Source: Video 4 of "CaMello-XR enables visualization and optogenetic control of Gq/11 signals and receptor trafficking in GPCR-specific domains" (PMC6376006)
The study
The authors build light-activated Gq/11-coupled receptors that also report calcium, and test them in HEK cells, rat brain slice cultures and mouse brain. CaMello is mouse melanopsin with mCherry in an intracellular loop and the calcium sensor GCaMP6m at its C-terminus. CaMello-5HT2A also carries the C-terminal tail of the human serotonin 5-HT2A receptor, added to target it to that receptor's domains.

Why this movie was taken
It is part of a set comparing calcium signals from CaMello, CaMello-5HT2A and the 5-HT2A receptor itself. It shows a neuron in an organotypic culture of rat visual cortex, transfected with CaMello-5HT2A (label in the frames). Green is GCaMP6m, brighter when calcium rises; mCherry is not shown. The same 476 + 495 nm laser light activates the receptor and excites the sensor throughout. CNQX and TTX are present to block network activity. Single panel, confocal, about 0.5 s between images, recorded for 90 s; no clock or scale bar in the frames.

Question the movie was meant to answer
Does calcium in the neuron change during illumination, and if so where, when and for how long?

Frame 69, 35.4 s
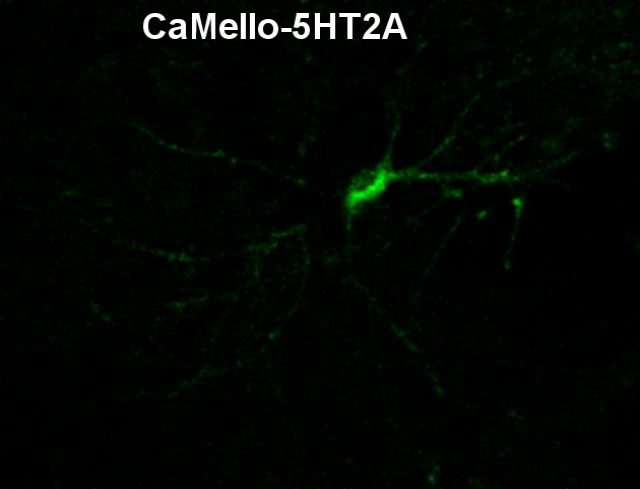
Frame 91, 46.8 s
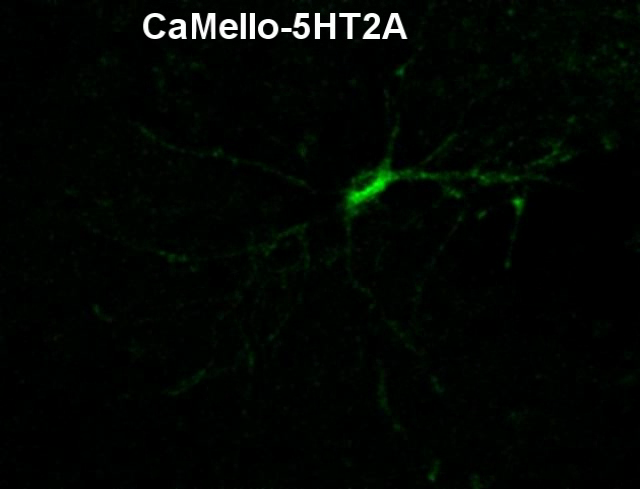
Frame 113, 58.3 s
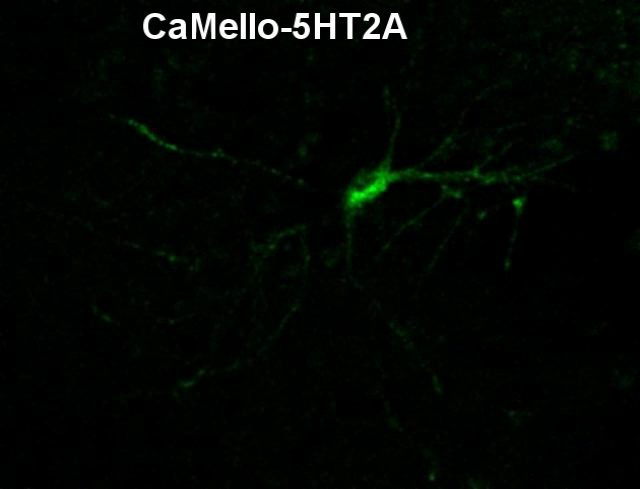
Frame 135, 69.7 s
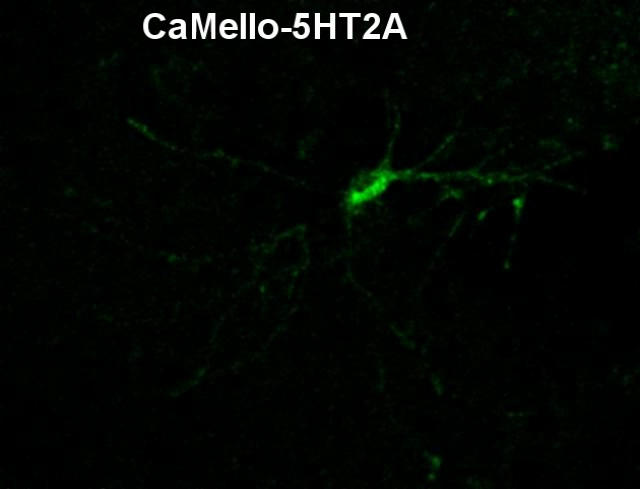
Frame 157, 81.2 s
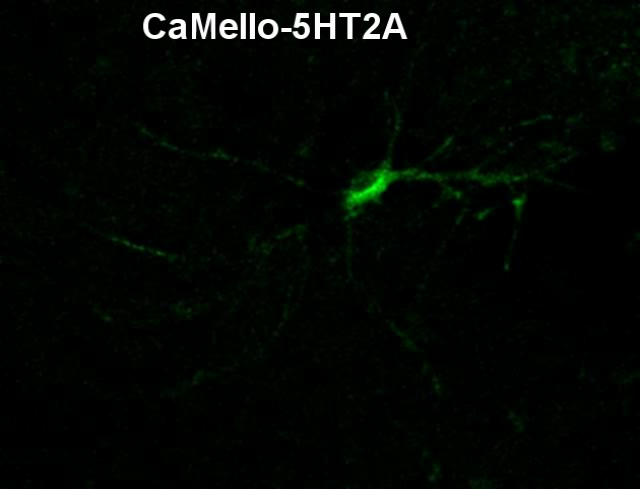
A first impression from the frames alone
Two sister branches appear to take turns releasing calcium after the main wave. Put together, the notes' event times alternate: descending branch ~31 s, nearest-soma branch ~39 s, descending ~43 s, nearest-soma ~54 s, descending ~67-69 s, nearest-soma ~73 s, descending ~85 s. No single note remarked on this. The contact sheets support several of these events (30.7, 41.1, 43.7, 53.6-56.2, 69.2, 74.4, 87.4 s). Inference: the branches share a junction, so IP3, ER calcium or store refilling could be shared between them, and a release in one could delay or prime the other. If all orders of four and three events were equally likely, strict alternation would have a probability of 1 in 35. However, the pattern was found after the fact, the exact sites within the descending branch differ, weak events may have been missed, and the first wave (both branches near 7-9 s) is left out.

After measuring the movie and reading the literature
Two branches' calcium flashes alternate, probably by chance
In one light-stimulated neuron, seven calcium flashes in two neighbouring branches do alternate in order, but independently flashing branches would do this fairly often, a distant pair in the same cell does it too, and the order breaks down when the whole branches are counted.

What cannot be settled first: this is one pair of branches, in one cell, with seven events. Long recordings and local IP3 release, which a coupling claim needs, are not available.

The neuron carries a light-activated Gq receptor fused to a calcium sensor. After a first wave it shows many small local calcium transients along its dendrites. The first reader noticed that two thin branches leaving the same swelling seem to take turns.

The flashes are real. Kymographs and automatic detection find three events at one site of the branch nearest the soma (onsets 38.5, 53.1, 71.8 s) and four in the descending branch (30.2, 41.1, 67.1, 84.3 s). Six of seven are 20-26 times the noise. Their order alternates strictly, 6 of 6 switches.

Several measurements lean towards coupling. With uniform random times the order has a probability of 0.028. The near-soma events also stay further from the descending ones than circular shifts give (6.6 against 4.7 s, P = 0.039). These values are not corrected for the pair having been chosen afterwards.

The rest speaks for chance. When each branch keeps its own intervals, strict alternation appears in 32-36% of shuffles; with dead times of 5-14 s, in 9-24%. Two of 45 branch pairs alternate strictly, against 1.3 expected (P = 0.40), and the second joins the descending branch to a far-left one that is not its sister. The delay varies from 2.6 to 14 s. Without the weak 67 s event the order has 4 of 5 switches. A distal segment that either branch may own fires seven times; counted with either, only 6 of 13 switches remain, no more than chance. That is the reader's own criterion for refutation. In the one other movie that could be tested, two adjacent branches do not alternate.

The best reading is independent local release in each branch with slow recovery. Separate events and gaps are seen; the recovery mechanism is untested. The paper already says that puffs appear randomly distributed, 'with each individual dendrite apparently acting independently'. Its Fig. 3b plots single neurites of this cell, probably including one of these two, and Figs 4 and 5 show similar local transients in other cells; none compares sister branches. Repeated IP3-evoked release at fixed sites is known in HEK cells (PMC5702060). My searches found no report of alternating sister dendrites (a check and others), but they cover only titles and abstracts.

What remains is a small numerical check that agrees with the authors' statement. Weak coupling is not excluded, and nothing that survives the fairer nulls favours it.

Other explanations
1) True coupling through the shared junction (IP3, ER calcium or refilling), about 8%. For: 6 of 6 switches; nearest gap P = 0.039. Against: no consistent delay; D events arise at different sites; 4 of 5 switches without the weak event; a distant pair alternates equally; the N event at 54-57 s spreads towards the junction but fades before it. Decisive tests (long recordings, local IP3 uncaging) cannot be run here.
2) Slow cell-wide drive with branches at different phases, about 5%. For: several regions fire close together near 41-45, 71-73 and 84-86 s. Against: distal segment versus D r = 0.19, P = 0.14; not tested beyond that.
3) Imaging artefact, about 1%. Against: 6 of 7 events at 20+ SD, local, lasting several frames, no negative counterparts, steady background.
4) Counting choices, about 3% as sole explanation: the order depends on where N ends and on the weak 67 s event; this adds to the main explanation.

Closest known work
Nearest, opened: PMC6376006 (source): same cell, states that dendrites appear to act independently, the opposite of the proposed coupling; gives no timing test. What is left beyond it is only a small numerical check of that statement in one pair. PMC5702060 (opened, passages): carbachol- and IP3-evoked puffs in HEK293 cells at immobile sites; same as N's fixed site; differs in cell type, scale and absence of branches. PMC7253181 (not opened, abstract opening only): puffs terminate by a mechanism involving partial ER depletion; not dendrites. PMC11962018 (not opened): Gq DREADD in rat visual-cortex cultures, about dendrite growth. Ten searches, including one for alternating release in sister branches, gave no paper on alternation; title/abstract searches are not exhaustive.

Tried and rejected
Corrected on re-check: my earlier '10 of 45 pairs alternate fully' counted pairs in which the rarer branch never fires twice in a row; strictly alternating pairs are 2 of 45. The looser count (10) is above its shuffle mean of 6.0 but within its 95% range of 1-11. Uniform-time null not used as deciding test, because branches have gaps and the pair was picked afterwards. Assigning the distal segment to either branch breaks alternation. No fixed delay. Video 5 adjacent branches do not alternate, though they lie so close that cross-talk between traces is possible. D beyond about 135 px is crossed by a dendrite from the soma, whose 15-33 s signal was not counted. Branch boxes were hand-drawn.

